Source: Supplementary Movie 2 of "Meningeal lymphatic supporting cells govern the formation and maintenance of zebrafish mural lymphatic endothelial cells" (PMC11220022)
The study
The authors examine meningeal cells that express the gene ependymin (epd) in zebrafish, and how they relate to mural lymphatic endothelial cells (muLECs), lymphatic-type cells that lie on the brain surface as separate cells, not as vessels.

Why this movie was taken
To follow both cell types in the same living embryo over the period in which muLECs develop. The fish is Tg(epd:mCherry-NTR; lyve1b:EGFP). Magenta is epd-positive cells; green is lyve1b, a lymphatic endothelial marker used here to show muLECs (not every green structure need be a muLEC). NTR is an enzyme that allows drug-induced cell killing, but no drug treatment is stated for this movie. Single panel of the head region; orientation is not stated. Imaging runs from 60 to 106 hours post-fertilization, one frame per 20 min; the printed clock (hours:minutes) starts at 00:00 and ends at 46:40. White, yellow and blue arrowheads were added by the authors to point out muLECs in different regions. Scale bar probably 200 µm (its description is cut off; the companion movies use 200 µm).

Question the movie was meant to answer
Where and when do epd-positive cells and muLECs appear, and how do their positions relate over time?

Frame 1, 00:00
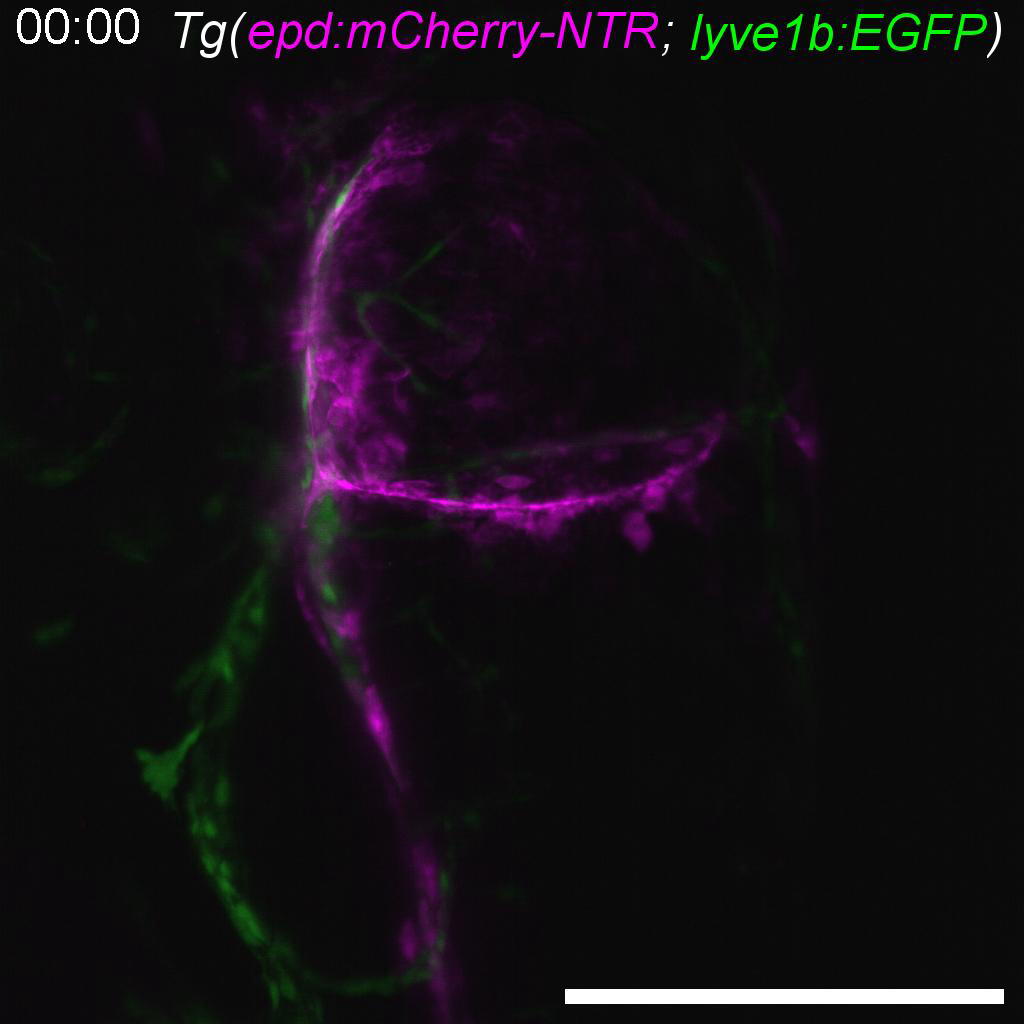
The meninges are forming here, the thin cell layers that wrap the brain. Two of their cell types are marked. One expresses *epd*, which in fish encodes ependymin, a secreted extracellular glycoprotein; in other work *epd* cells form a barrier-like layer of the inner meninges, related to meningeal fibroblasts but distinct from them [PMC12047863]. The other, muLECs, is known to sprout from the choroidal vascular plexus at the brain's edge from about 56 hpf, depend on Vegfc signalling, travel along the mesencephalic vein and stay as separate cells that take up material from the surrounding fluid [PMC8067019]. The movie asks whether *epd*-positive cells mark out the territory that muLECs later occupy.

At 60 hpf the *epd* population is already laid out. Its cells line one edge of a domed region, probably the optic tectum, and a sharp band crosses the dome's base, probably at the tectum-hindbrain border. Rounded cells cluster where edge and band meet, and a thinner strand continues along the probable hindbrain margin.

Elongated *lyve1b*-positive cells lie along the edge and strand, close to *epd* cells. Beside the transverse band runs only a faint, straight *lyve1b*-positive vessel, probably the mesencephalic vein itself, so two possible tracks, vein and *epd* band, cross here side by side. The brighter chain around an oval space, possibly the ear, is probably vein or facial lymphatic. So along this band, *epd* cells are in place before recognisable muLECs; overlap in the image does not prove contact.

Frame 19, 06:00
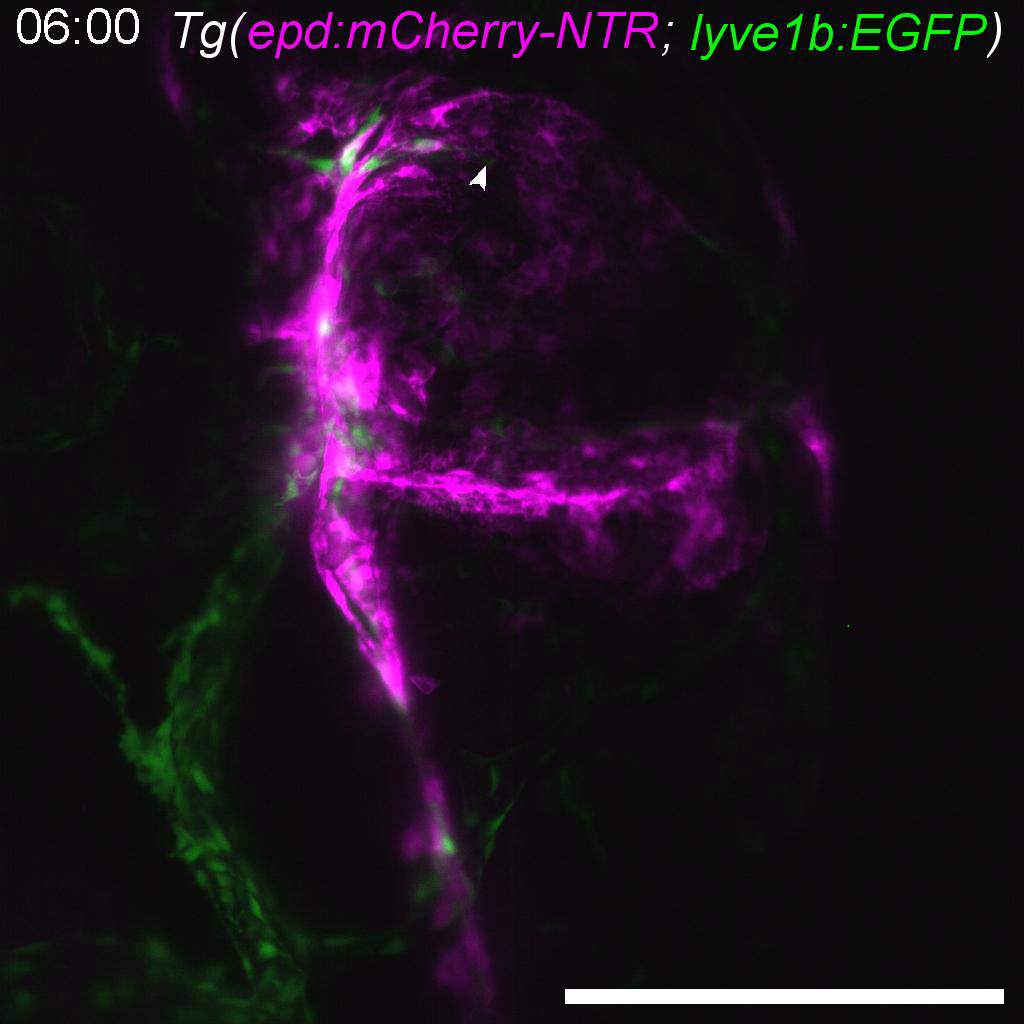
Lymphatic-type cells are beginning to move from the edge of the probable tectum onto its surface, and their first attempt fails. *lyve1b*-positive cells bunch at the far end of the *epd*-lined edge by about 01:20-02:00. One already reaches a thin process inward over the dome at 02:40-03:00 and draws most of it back by about 04:00. From 05:00 slender processes fan out again, and by 06:00 one reaches farther inward (white arrowhead). Vegfc-driven sprouting is the likely cause, though no ligand is visible here. *epd*-positive strands were already spreading along this route, so the muLECs appear to be entering occupied territory; that order fits guidance by *epd* cells but does not show it.

The *epd* population itself is expanding: a faint network covers more of the dome, and the basal band loosens from a sharp line into a meshwork spreading toward the hindbrain. Migration or new promoter activity could explain this, with mCherry accumulation adding brightness. The transverse band still lacks clear muLECs.

Beside the probable ear, the *lyve1b* chain gains a long side branch, making facial lymphatic more likely than vein.

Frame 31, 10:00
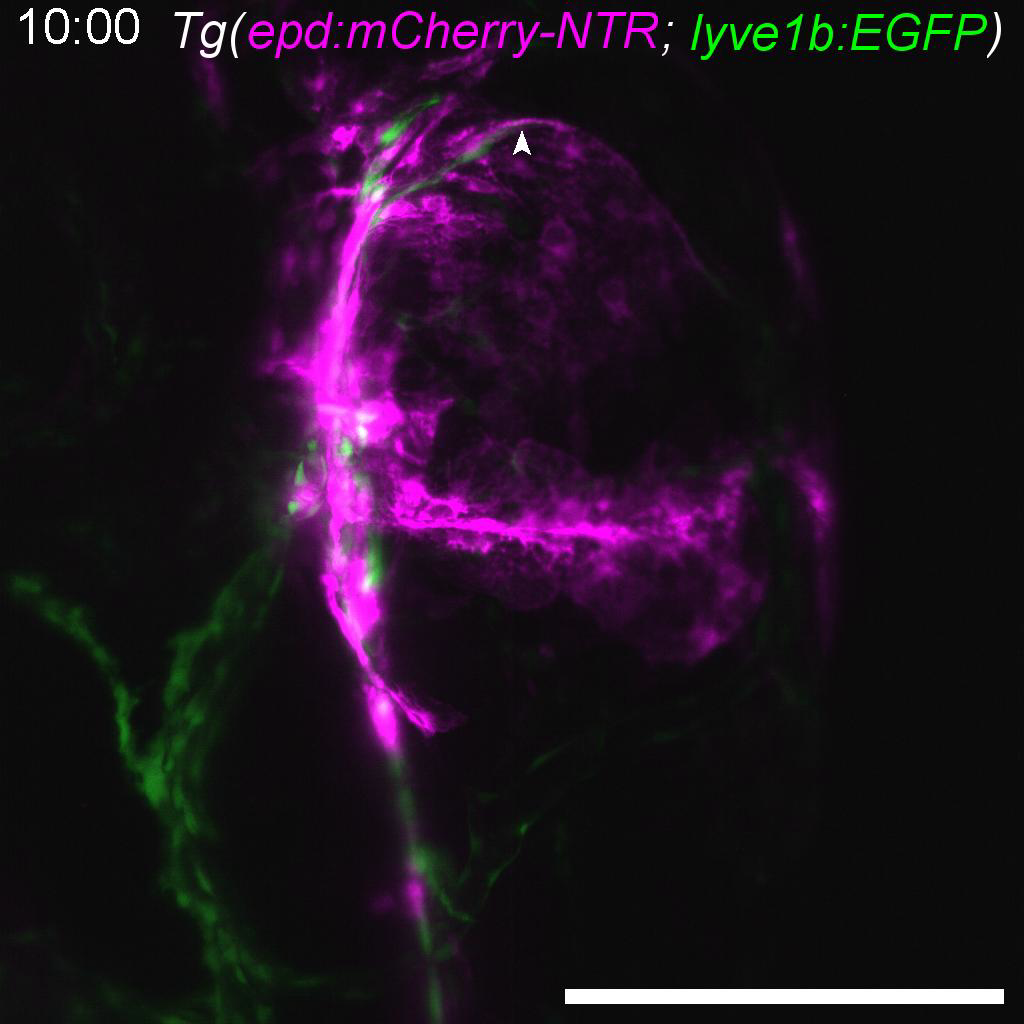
The leading muLEC changes course, abandoning its inward path for the rim of the probable tectum. Its long process shortens by about 07:20-08:00 while the cell body becomes compact and bright. When the cell stretches out again at about 09:00 it still points inward, but between 09:20 and 10:00 the process swings outward and becomes a long, thin extension along the dome's outer rim (white arrowhead). This looks like a migrating cell testing and withdrawing protrusions, probably through actin remodelling. The new extension runs along an *epd*-positive strand already visible there, which strengthens the case that *epd* cells offer a path or local cue. But *epd* strands also lined the inward path, so the choice between them needs another cue, and both cell types could simply be following the same tissue border.

At the junction with the transverse band, *lyve1b*-positive cells become more distinct, with elongated ones beside the *epd* strand toward the hindbrain. The band itself still lacks clear muLECs.

The *epd* sheet spreads modestly farther over the hindbrain, beyond the general tissue shift, and a separate *epd*-positive projection lengthens from the hindbrain-margin strand, which suggests active cell extension as well as reporter build-up.

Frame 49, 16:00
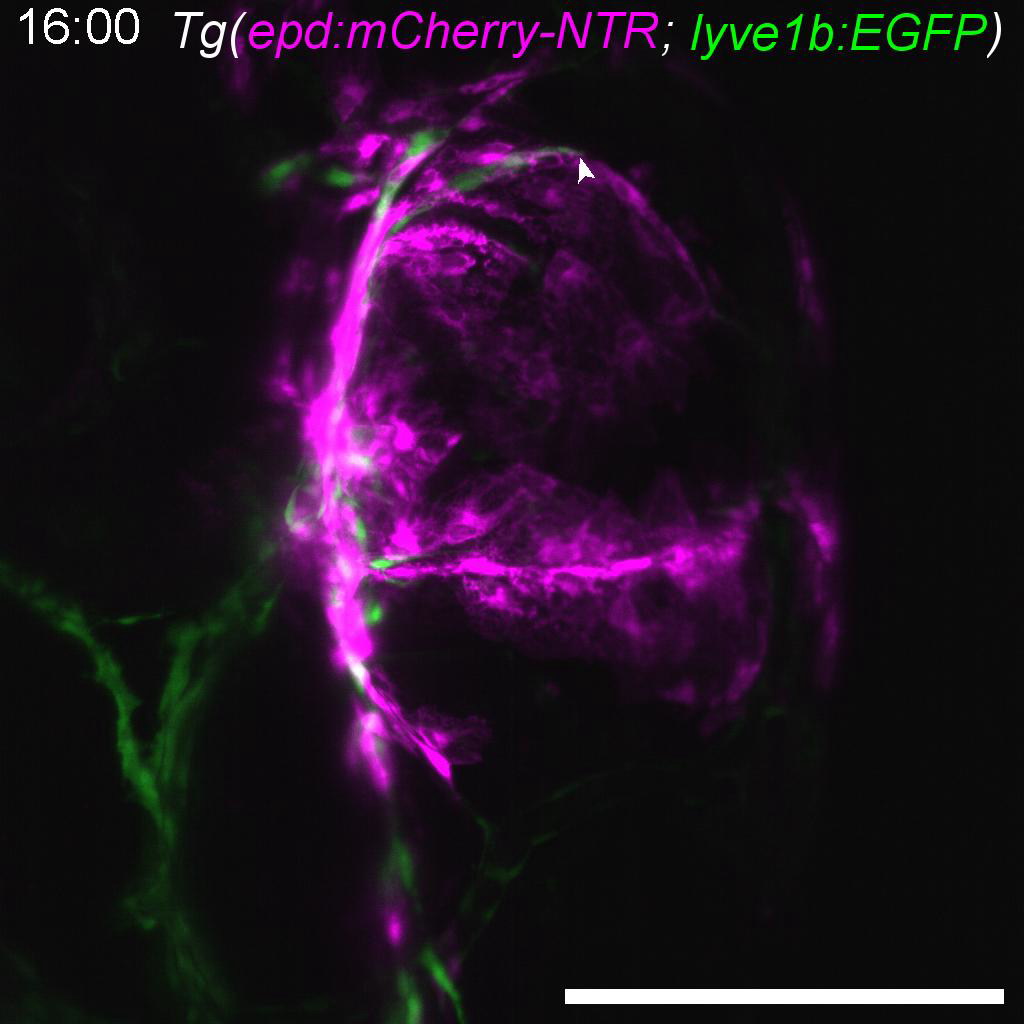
A second route onto the brain is opening: a *lyve1b*-positive cell, probably the first muLEC here, is testing the entrance to the transverse band. At 10:00 the *epd* strand stopped short of the lateral edge. By 11:00 it bridges that gap, and the cell at the junction already sends out a tapered process. The cell shortens this at about 12:20 and re-extends from 13:00, while its compact body stays near the edge. The process does not lie on the bright band but slightly to its tectal side, in line with the faint vessel that is probably the mesencephalic vein. By 16:00 the cell forks, with a second, short branch on the side of the *epd* band. *epd* cells lined this area for hours beforehand, which fits a substrate or local signal, but the first probing follows the vein's line at least as well.

On the tectal rim, the leading muLEC again reaches out by 11:00, pulls back into a bright, compact form at 12:00, then re-extends, gaining little net ground. A fainter *lyve1b*-positive process curves inward over the dome, while other cells move off the edge away from it, so migration is not all toward the tectum.

The *epd* network strengthens along the rim ahead of the muLEC and rises from the band into the dome, by spreading, new expression or both.

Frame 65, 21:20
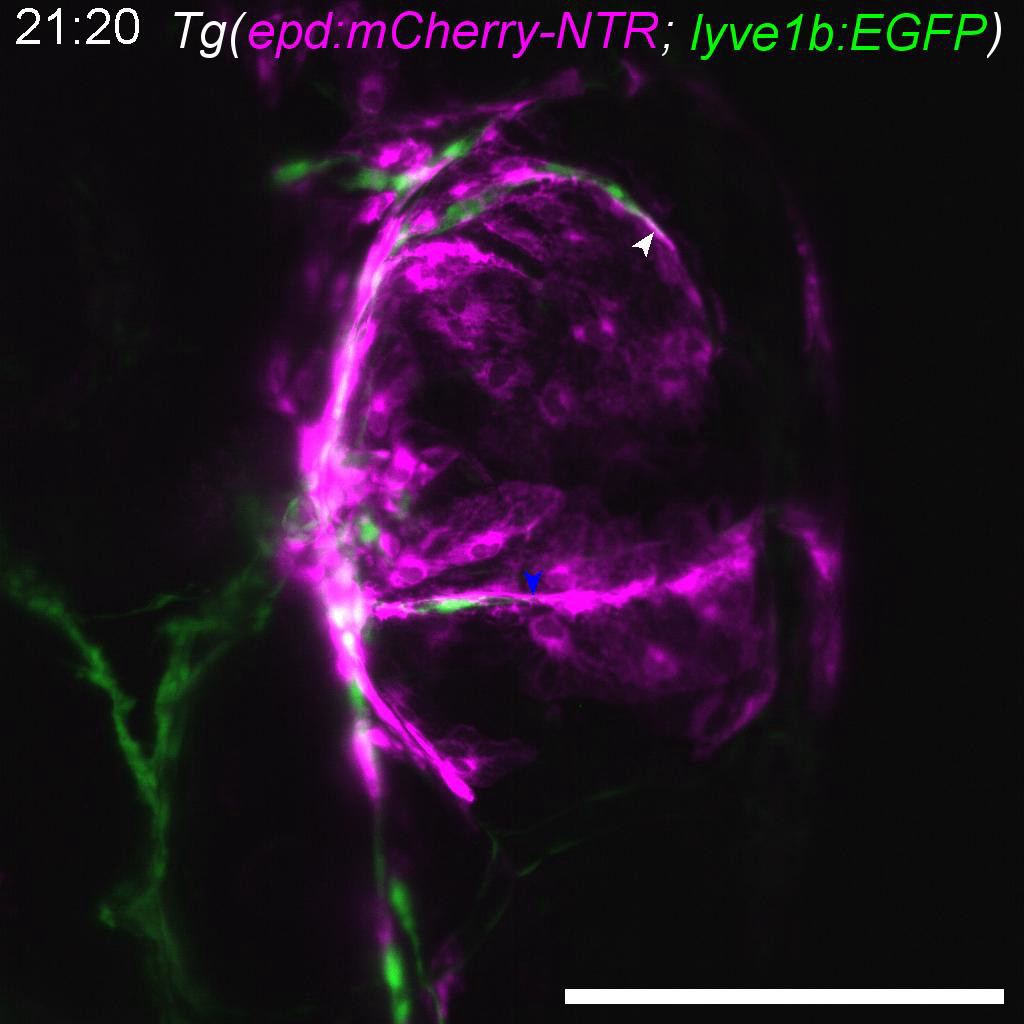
The first transverse-band muLEC chooses between two tracks. From 16:00 to about 18:00 it stays forked, one branch in line with the probable mesencephalic vein and the other along the *epd* band. By 18:20-18:40 it has withdrawn the vein-side branch and thickened the one on the *epd* band, and its body follows, advancing about 40 µm by 20:00 and slipping back about 15 µm by 21:20 (if the bar is 200 µm), with its thin process ahead (blue arrowhead). This supports identifying it as a muLEC, since a body that leaves its origin is moving, not just sprouting as vessel. The switch is the clearest sign so far that the *epd* band can be a preferred path, in one cell.

On the tectal rim, the lead cell draws in to a compact body at about 19:20, then surges roughly 55 µm by 21:20. A *lyve1b*-positive body now lies well along the rim, with a second farther back. Rounding just beforehand makes division plausible, but a following cell could also explain the pair.

The rim muLEC's tip overlaps *epd* signal that preceded it, although the wide dome surface also carries *epd* cells and stays largely free of muLECs. Thus *epd* expression alone probably does not set the route; the tissue border or a local ligand may add to it. More *epd* cells show distinct outlines across the dome, probably from reporter build-up or spreading.

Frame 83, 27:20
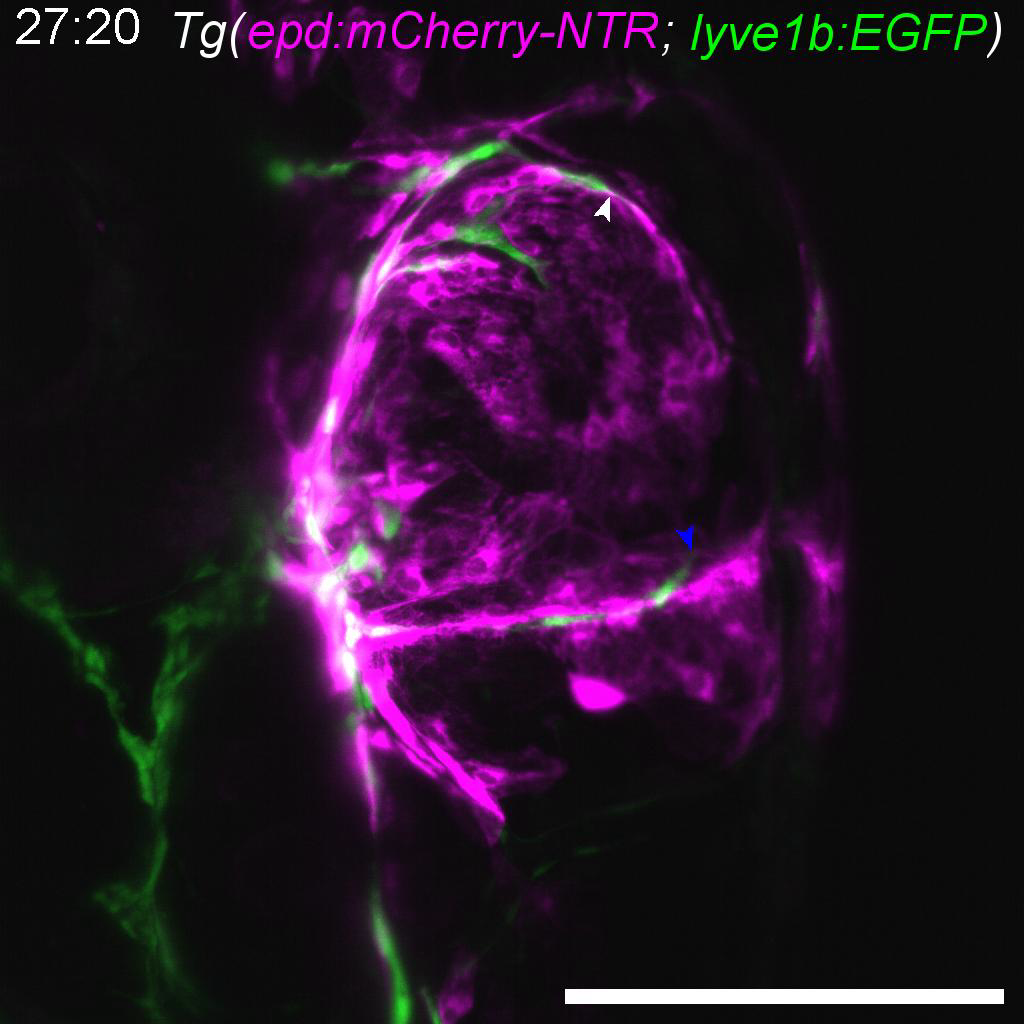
The transverse-band muLEC population is growing by division. The single cell advances until about 23:20, then at 24:00 withdraws its processes and rounds into a bright, compact ball on the *epd* band. It lengthens at 24:20, and by 24:40 two *lyve1b*-positive bodies separate from that spot, with no other cell seen arriving along the band. The rear daughter first moves back toward the lateral edge until about 26:00, then reverses and advances quickly. The front one ends roughly 100 µm beyond the 21:20 body (if the bar is 200 µm). Both stay on the *epd*-lined band until the leader's tip bends off it toward the tectum at 27:20 (blue arrowhead). A further *lyve1b* wedge appears at the lateral entrance from about 26:40.

On the tectal rim the lead tip withdraws 25-30 µm, although *epd* cells still line the path ahead, so an *epd* track does not by itself sustain advance. The cell behind it broadens and by about 25:00 extends inward among *epd* cells. A separate, slimmer *lyve1b*-positive cell follows from the edge from about 25:40.

In the hindbrain sheet, an *epd* cell already in place brightens around its nucleus from 25:40 and becomes intensely bright and compact at 27:00-27:20. Rounding for division is most likely; death is the main alternative.

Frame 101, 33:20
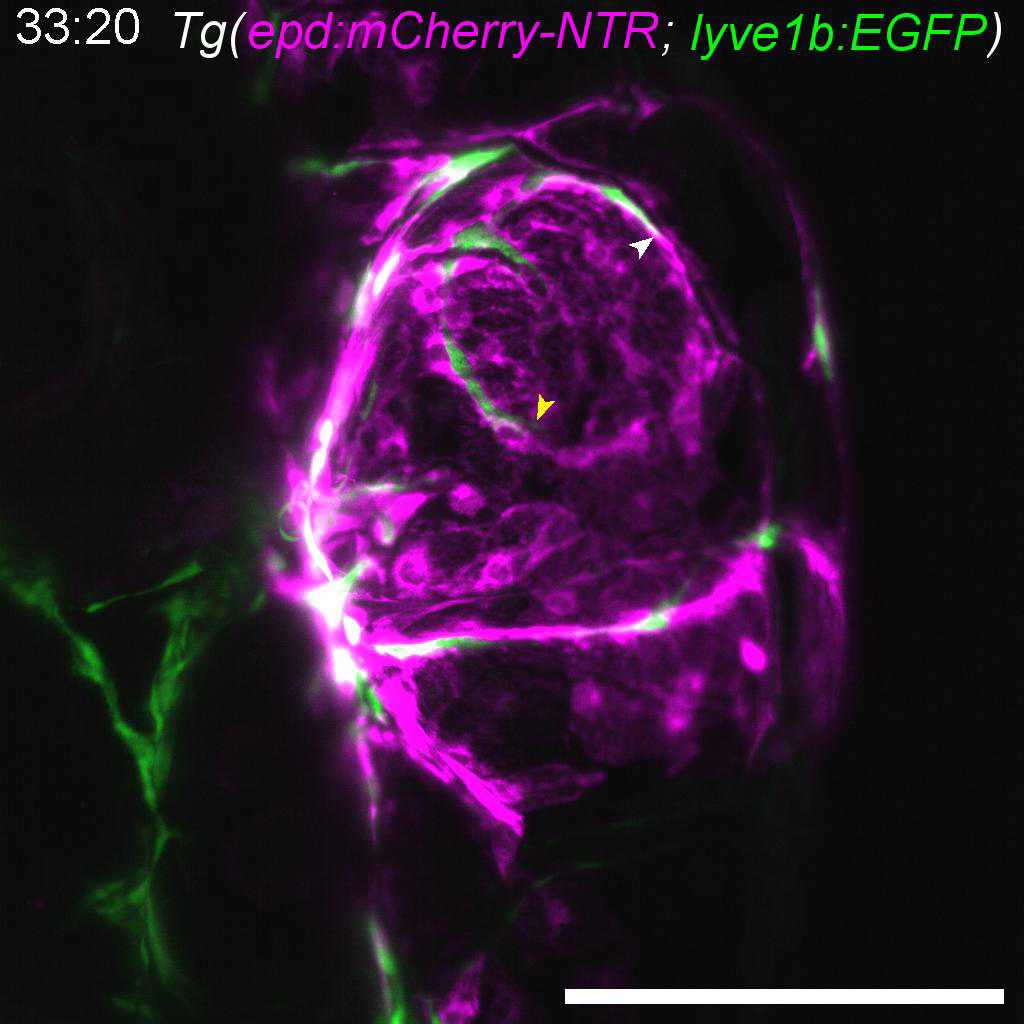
A third muLEC route is opening across the probable tectum. The slimmer cell that had followed from the edge, not the broader one ahead of it, becomes compact by 28:20 and turns at about 29:00 onto the edge of the inner *epd* network, a contour already present at 27:20. It creeps at first, then between 30:20 and 33:20 extends roughly 70 µm along it with the cell body following (yellow arrowhead; if the bar is 200 µm). Another small *lyve1b*-positive body appears at the entry site by 32:40.

The transverse-band leader reaches the band's inner end, probably the midline, by about 29:00-30:20, then stays compact. On the way it leaves the brightest *epd* line, its trailing process arcing about 10-15 µm to the tectal side over only faint *epd* signal and joining the line of the probable mesencephalic vein. So the densest *epd* track is not the only path a muLEC can use. The follower stalls, and the new cell at the lateral entrance separates from the edge by about 32:20. The rim cell pauses until 30:20, then regains its lost ground.

The intensely bright hindbrain *epd* cell spreads by 27:40 into two patches, which resolve into two neighbouring *epd* cells by about 30:00, while local fluorescence stays high. Other *epd* cells flash in the same way on the dome. This favours division over death, so proliferation probably helps build the *epd* sheet.

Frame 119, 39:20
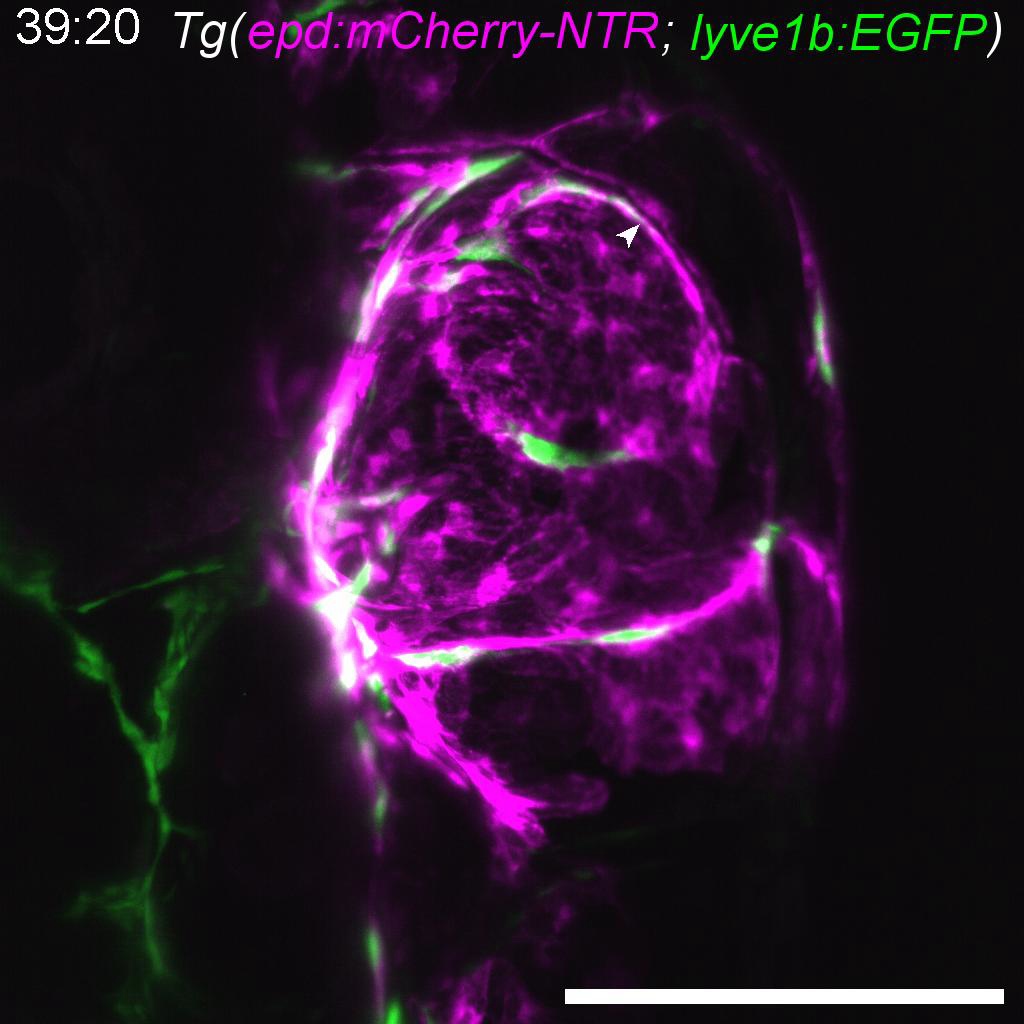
The tectal muLEC finishes crossing onto its new track and becomes a separate cell. At 34:20 it is still stretched along the inner *epd* contour, with a forked front and a thin tether back to the entry site. By 35:00-35:20 its body is compact, and by about 36:00 the tether has parted, probably through rear contraction. A single process then replaces the fork and advances quickly until about 37:20 and slows, while the body creeps. The tip has gained roughly 45 µm (if the bar is 200 µm), following an arc that *epd* cells marked at 33:20; a *lyve1b*-positive cell remains behind near the entry site.

Migration elsewhere is giving way to settling. The transverse band holds three muLECs roughly 70-80 µm apart: the midline leader, the middle cell and the lateral recruit. The middle cell holds a process off the band, along the leader's earlier path, until about 37:20 and then withdraws it; the lateral cell briefly extends a side branch toward the hindbrain. Mutual repulsion could space them, but three cells cannot establish that. The rim tip makes no net gain.

Between tectum and band, rounded *epd* cells give way to a finer meshwork by about 35:20, probably by flattening or moving away.

